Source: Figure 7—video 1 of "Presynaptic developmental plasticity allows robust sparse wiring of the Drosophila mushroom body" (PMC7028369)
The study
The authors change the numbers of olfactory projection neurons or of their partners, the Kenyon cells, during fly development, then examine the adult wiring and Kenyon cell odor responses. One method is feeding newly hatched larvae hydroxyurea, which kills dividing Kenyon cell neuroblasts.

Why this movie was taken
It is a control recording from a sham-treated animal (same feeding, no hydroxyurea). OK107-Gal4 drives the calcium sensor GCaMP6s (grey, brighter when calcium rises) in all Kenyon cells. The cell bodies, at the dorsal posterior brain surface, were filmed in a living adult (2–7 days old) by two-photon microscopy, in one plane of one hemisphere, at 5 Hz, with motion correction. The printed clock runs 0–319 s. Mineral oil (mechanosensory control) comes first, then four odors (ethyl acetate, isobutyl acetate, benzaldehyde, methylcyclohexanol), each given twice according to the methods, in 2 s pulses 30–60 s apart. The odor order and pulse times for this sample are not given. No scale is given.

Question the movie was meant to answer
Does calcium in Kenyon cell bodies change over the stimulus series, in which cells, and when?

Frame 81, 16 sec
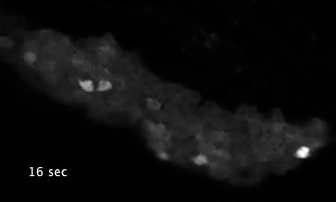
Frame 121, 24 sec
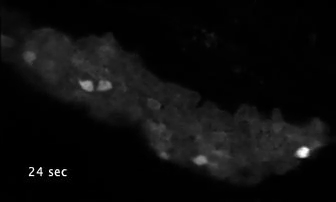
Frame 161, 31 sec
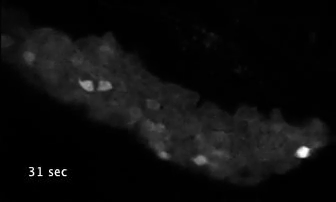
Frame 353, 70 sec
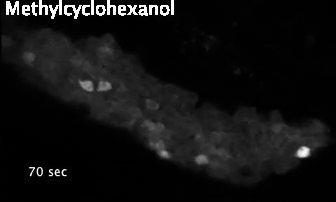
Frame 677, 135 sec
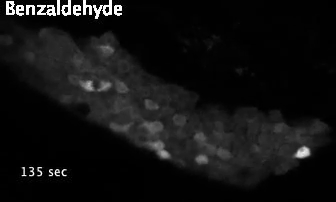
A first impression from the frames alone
One Kenyon cell behaves like a step integrator: calcium barely decays between pulses and its baseline climbs before a very large isobutyl acetate response. Seen: the kymograph shows abrupt steps in this cell at the pulse times. Between pulses the level stays high rather than returning to the first baseline. Isobutyl acetate then takes it to the display limit, and the second pulse holds it there longer than the first. It fades only slowly, then steps up again at the second ethyl acetate pulse. Its neighbors on the same line stay dim, so a whole-field brightness change is unlikely. Known: GCaMP6s is slow, but its decay takes seconds, not the 30 s or so between pulses. Inference: the cell may keep firing, clear calcium poorly, or carry a trace of past stimuli that primes later responses. Slow movement of this cell into focus could explain the climbing baseline but not the abrupt steps.

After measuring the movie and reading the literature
Odor calcium fades slowly in some Kenyon cells
A fly memory-center neuron that seemed to hold every odor signal actually loses most of each early one before the next puff, so small leftovers may add up; its long-lasting response to one odor is also seen in a minority of its neighbors, and the authors mention such lasting rises.

Tests that would decide the question cannot be run here: there is no calcium-insensitive marker, no z-stack, no shuffled odor order and no recording of firing. The brightest phase is clipped. What follows is one cell in one animal, with 28-31 other regions for comparison.

The abrupt rises are real. At seven of ten pulses the upper soma brightens within seconds, without lateral movement; the first isobutyl acetate (IBA) response is huge. The cell also responds to mineral oil, probably to air flow or touch.

It does not hold each step. In six of six unclipped pulses it loses more than half before the next pulse, although early decay can be slow: after the second mineral oil pulse only 4% is gone some 10 s after the peak. Pre-pulse levels do climb over the first five pulses, from 40 to 58, in the top 6-11% of the tissue. After that the parts of the soma disagree: the upper part falls, the center is flat and then rises, and the lower-left edge, which carries the benzaldehyde response, nearly doubles. That edge may be a neighbor; I cannot resolve it. The imaged plane also changes slowly, and this could cause part of the climb or part of the later fall.

A simple leaky sum of the first four pulses, with a 44 s decay, describes the early climb. Allowing linear drift fits better but pushes the decay to 198 s, so the constant is not well determined. The first reader's 'clears calcium poorly' is therefore partly supported; 'primes later responses' is not shown. Across 22 responders, climb and IBA size are weakly and not significantly related (rho 0.37, p 0.086).

The IBA tail is long but not unique. Unclipped pixels around this cell keep 59% at the next pulse and the neurite 38%; after the second IBA pulse they keep 27% and 22%, so the apparent longer second hold is clipping. Over half is kept by 6 of 19 unclipped responders here and by 12 of 14 in the reduced-KC movie, which corrects my earlier, higher figures from a check. In that movie tails also follow the second mineral oil pulse, so they are not special to IBA.

The paper's Methods already mention enduring increases after the first IBA presentation in some animals. Luedke et al. reported odor-specific calcium in Kenyon cell bodies for at least 20 s. What is left is a modest overlap of tails from unlike stimuli in one cell, of unknown cause and consequence.

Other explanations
1. True step integrator or priming (gain changed by history): about 7%. For: pre-levels rise over the first five pulses; 198 s fit; positive though non-significant rho. Against: over half of every unclipped step lost; upper soma falls after BZ1; IBA2 tail shorter than IBA1. Needs shuffled order, which cannot be run: order is fixed in this animal.
2. Focal change as main cause of the climb: about 10%. For: texture correlation with the start falls 1.00 -> 0.85 before IBA1 and 0.70 at the last pulse; it may also cause the drop after BZ1 that I count against the integrator. Against: non-responders drift only -4 to +6% per gap; rises are abrupt. Needs a static marker or z-stack: absent.
3. Continued firing after odor: about 6% as main cause of the IBA tail. The faster neurite is weak evidence against. Needs electrophysiology: absent.
4. Damaged cell: about 2%. Its jumps are pulse-locked, unlike the bright cell the authors flag in video 2.
5. Whole-field brightness change: rejected; annulus 36 -> 47 while soma 55 -> 242.

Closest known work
Nearest: PMC5960692 (Luedke et al. 2018, opened). OK107 GCaMP6f: prolonged odor responses more frequent in KC somata than KC dendrites, odor-specific pattern for at least 20 s after offset. Same: long somatic tail, faster in a process. Differs: 10 s odors, faster sensor, each recording 20 s after odor. Left as new: only the modest overlap of tails from different stimuli in one cell.
PMC7028369 (source, opened): enduring increases after first IBA in some animals.
PMC5947940 (Groschner et al. 2018, passages opened): alpha-beta core KCs integrate membrane voltage to spike threshold on the timescale of odor discrimination; different variable and much shorter times.
PMC5818553 (Xing and Wu 2018, passages opened): in fly motor terminals GCaMP reports residual calcium and slower clearance lengthens decay; not KC somata.
PMC8612741 (abstract only): evidence accumulation in on/off alpha-beta core KCs.

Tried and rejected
First retention counts (13 of 13 in video 2, median 82%; 20 responders, median 45%, in the main movie) used an early peak window and included clipped cells; some values exceeded 1, so they overstated retention. Replaced by a check (true peak, clipped and flagged cells excluded): 12 of 14, median 66%; 6 of 19, median 33%. Fits of a check share the early window: the population decay constant of 33 s came from 21 fits including clipped cells. Retention after MCH in other responders is high (3 of 6 and 3 of 5 over half), which goes against 'most signals decay' for the population; few cells. Video 2 also has a large jump at MO2 (9 of 12 unclipped responders keep over half), so tails there are not specific to IBA. NMF gave unstable parts and is not used. Clipped-soma decay constants (79-396 s) not used. Duplicated frames and lateral jumps: none found. Decoding keeps every third frame (0.6 s).

